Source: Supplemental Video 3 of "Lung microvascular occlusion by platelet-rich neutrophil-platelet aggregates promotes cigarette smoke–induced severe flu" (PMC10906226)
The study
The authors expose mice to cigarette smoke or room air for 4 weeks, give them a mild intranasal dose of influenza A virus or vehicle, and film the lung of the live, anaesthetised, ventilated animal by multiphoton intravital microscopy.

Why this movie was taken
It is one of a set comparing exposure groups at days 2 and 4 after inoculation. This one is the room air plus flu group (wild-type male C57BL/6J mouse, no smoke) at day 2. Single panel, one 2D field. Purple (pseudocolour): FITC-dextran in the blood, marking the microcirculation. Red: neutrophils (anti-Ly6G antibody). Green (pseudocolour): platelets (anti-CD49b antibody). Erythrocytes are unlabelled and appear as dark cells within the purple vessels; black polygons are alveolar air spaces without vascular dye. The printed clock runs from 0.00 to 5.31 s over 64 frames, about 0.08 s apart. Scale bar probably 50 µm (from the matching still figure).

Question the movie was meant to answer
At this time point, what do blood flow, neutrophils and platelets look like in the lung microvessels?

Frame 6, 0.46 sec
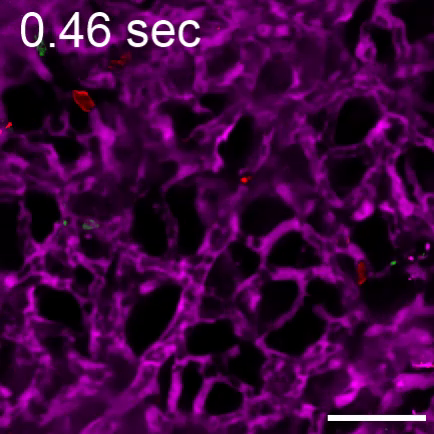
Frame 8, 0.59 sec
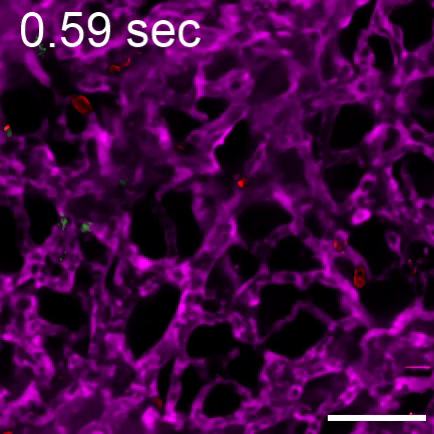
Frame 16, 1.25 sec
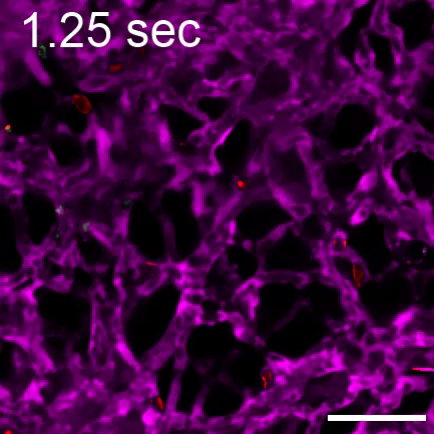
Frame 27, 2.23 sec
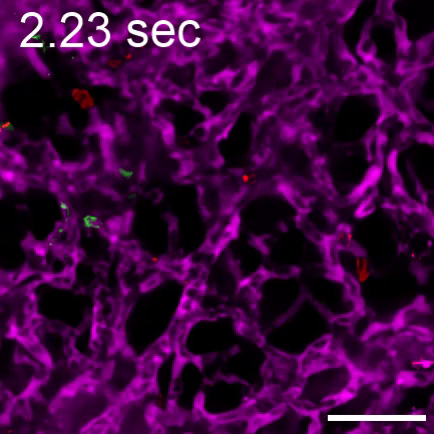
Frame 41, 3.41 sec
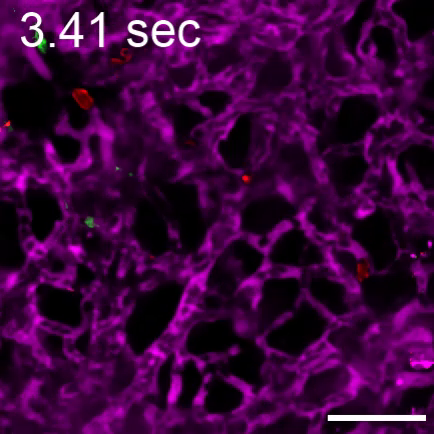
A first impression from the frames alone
A neutrophil advances stepwise along one septum while neighbouring neutrophils stay held, changing shape from ragged to compact to rod-like. Seen: a Ly6G-positive signal lies at successive sites at 1.25, 1.57-1.64, 1.90, 2.49 and 3.01-3.08 s. Steps are roughly 11-27 µm, and earlier sites are empty later although the septum is in view. It is a ragged patch at 1.25 s, a compact cell at 1.57 s and a thin rod lying along the septum at 1.90 s. Inference: the largest step, about 27 µm in 0.59 s, implies tens of µm per second. That is far above ordinary leukocyte crawling (µm per minute, established), so blood pressure probably pushes the cell through successive narrow segments. Several cells passing in turn remains possible. The same small field holds neutrophils retained for more than 4 s, so both behaviours coexist.

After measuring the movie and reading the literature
One neutrophil hops through a lung capillary wall
In one film of a ventilated mouse lung, a single labelled white blood cell seems to jump along the wall of an air sac in steps of about 12 to 27 micrometres with at least one short stop, while another nearby stays put; stopping in lung capillaries on the way through has been known for decades.

Neutrophils must squeeze through many lung capillaries and often stop on the way. The first reader saw one advance in steps along a septum. This rests on one cell in one movie. Two things cannot be tested here: whether it is the same cell across frames in which it is unseen, and why it pauses.

The main danger was the ventilator, since each breath moves the tissue and changes the optical plane, so fixed cells could appear in turn. That can be tested, because the breath repeats every seven saved frames. At one phase the septum overlays itself within two pixels and a held neutrophil returns to its place, while the signal is absent at 1.31 s and then further along at 1.90, 2.49 and 3.08 s. All 8 sites tested are empty in every matched frame. Fixed cells are very unlikely.

With tissue motion removed, the signal moves about 13 µm, stays within about 1 µm per frame for 0.19 s, then moves about 13 and 27 µm. A weaker spot suggests another 12 µm step and a second slow period. Moving intervals average 46-68 µm/s, against crawling of 2-5 µm per minute in the paper, so if this is one cell, flow carries it. Neither pressure nor capillary width was measured. At two detection thresholds every transient red object lies on this path, 7 of 7 and 9 of 9; at the loosest, 12 of 15. That favours one cell, but several in turn remain possible.

Two parts of the claim fail. Ragged, compact and rod-like sections do not show deformation, because a held neutrophil's section varies more than this with the plane. And only one of two held neighbours is there throughout; the other arrives by 0.72 s and settles. Frames were also removed at each inflation peak.

Of four other movies, two at 15 fps could have shown hops and did not. The two slow vehicle movies show red cells that come and go, which gives no reason to tie this to flu.

The paper states rapid neutrophil transit for vehicle mice and absent recruitment for this group. Fig 2B shows an unmarked cell at the same junction. Figs 3 to 5 and the supplement text do not describe hops. Stopping in alveolar capillaries is established, and pausing and squeezing are described in mice. The finding is real in the main and ordinary in kind. Hops timed to inflation is the only fresh reading, and one interval of three speaks against it.

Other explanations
1. Several neutrophils passing in turn on one path, 0.18. For: gaps up to 0.59 s, differing brightness and section. Against: never two at once, ordered advance, almost no transients elsewhere. Not excluded.
2. Separate stationary neutrophils entering the plane on different breaths, 0.03. Against: matched-phase sites empty on all other breaths with septa in register.
3. Tissue motion alone, under 0.02: same-phase shifts 2 px or less, against steps of 18-52 px.
4. Free antibody or debris, 0.02: sections at frames 18-20 are cell-sized (about 8x7 µm), but frames 31 and 32 alone could be fragments.
5. Crawling: excluded by speed for a single cell.

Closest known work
Nearest: PMC3603890 (opened), which states, citing Hogg 1987, Gebb 1995 and Lien 1987 (originals not opened), that about half of neutrophils stop at least once on their way through the lung, attributed to low deformability. Same: stopping during alveolar capillary transit. Differs: a simulation. Left as new: only sub-second positions of one cell at day 2 of mild flu.
PMC13419584 (opened): lung neutrophils often pause within capillary segments; mean 0.10 µm/s, far slower.
PMC12126238 (opened): neutrophils squeeze through lung capillaries under 5 µm.
PMC7145899 (opened): review; narrow capillary segments are the site of retention.
PMC8089477 (opened): marginated neutrophils, and circulating ones stopping in lung microvessels.
PMC12077900 (opened): capillary retention after kidney injury.

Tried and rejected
Fixed cells re-entering the plane. Breathing displacement. Absence at frames 22-23 as departure: rejected, since the held neutrophil is also invisible in deflated frames. Shape change as deformation: rejected as plane-dependent. 'All neighbours held': rejected, one arrives. The red-magenta streak near (425,366) is on another path and recurs every breath. No transient elsewhere: true at two thresholds, three tiny specks at the third.

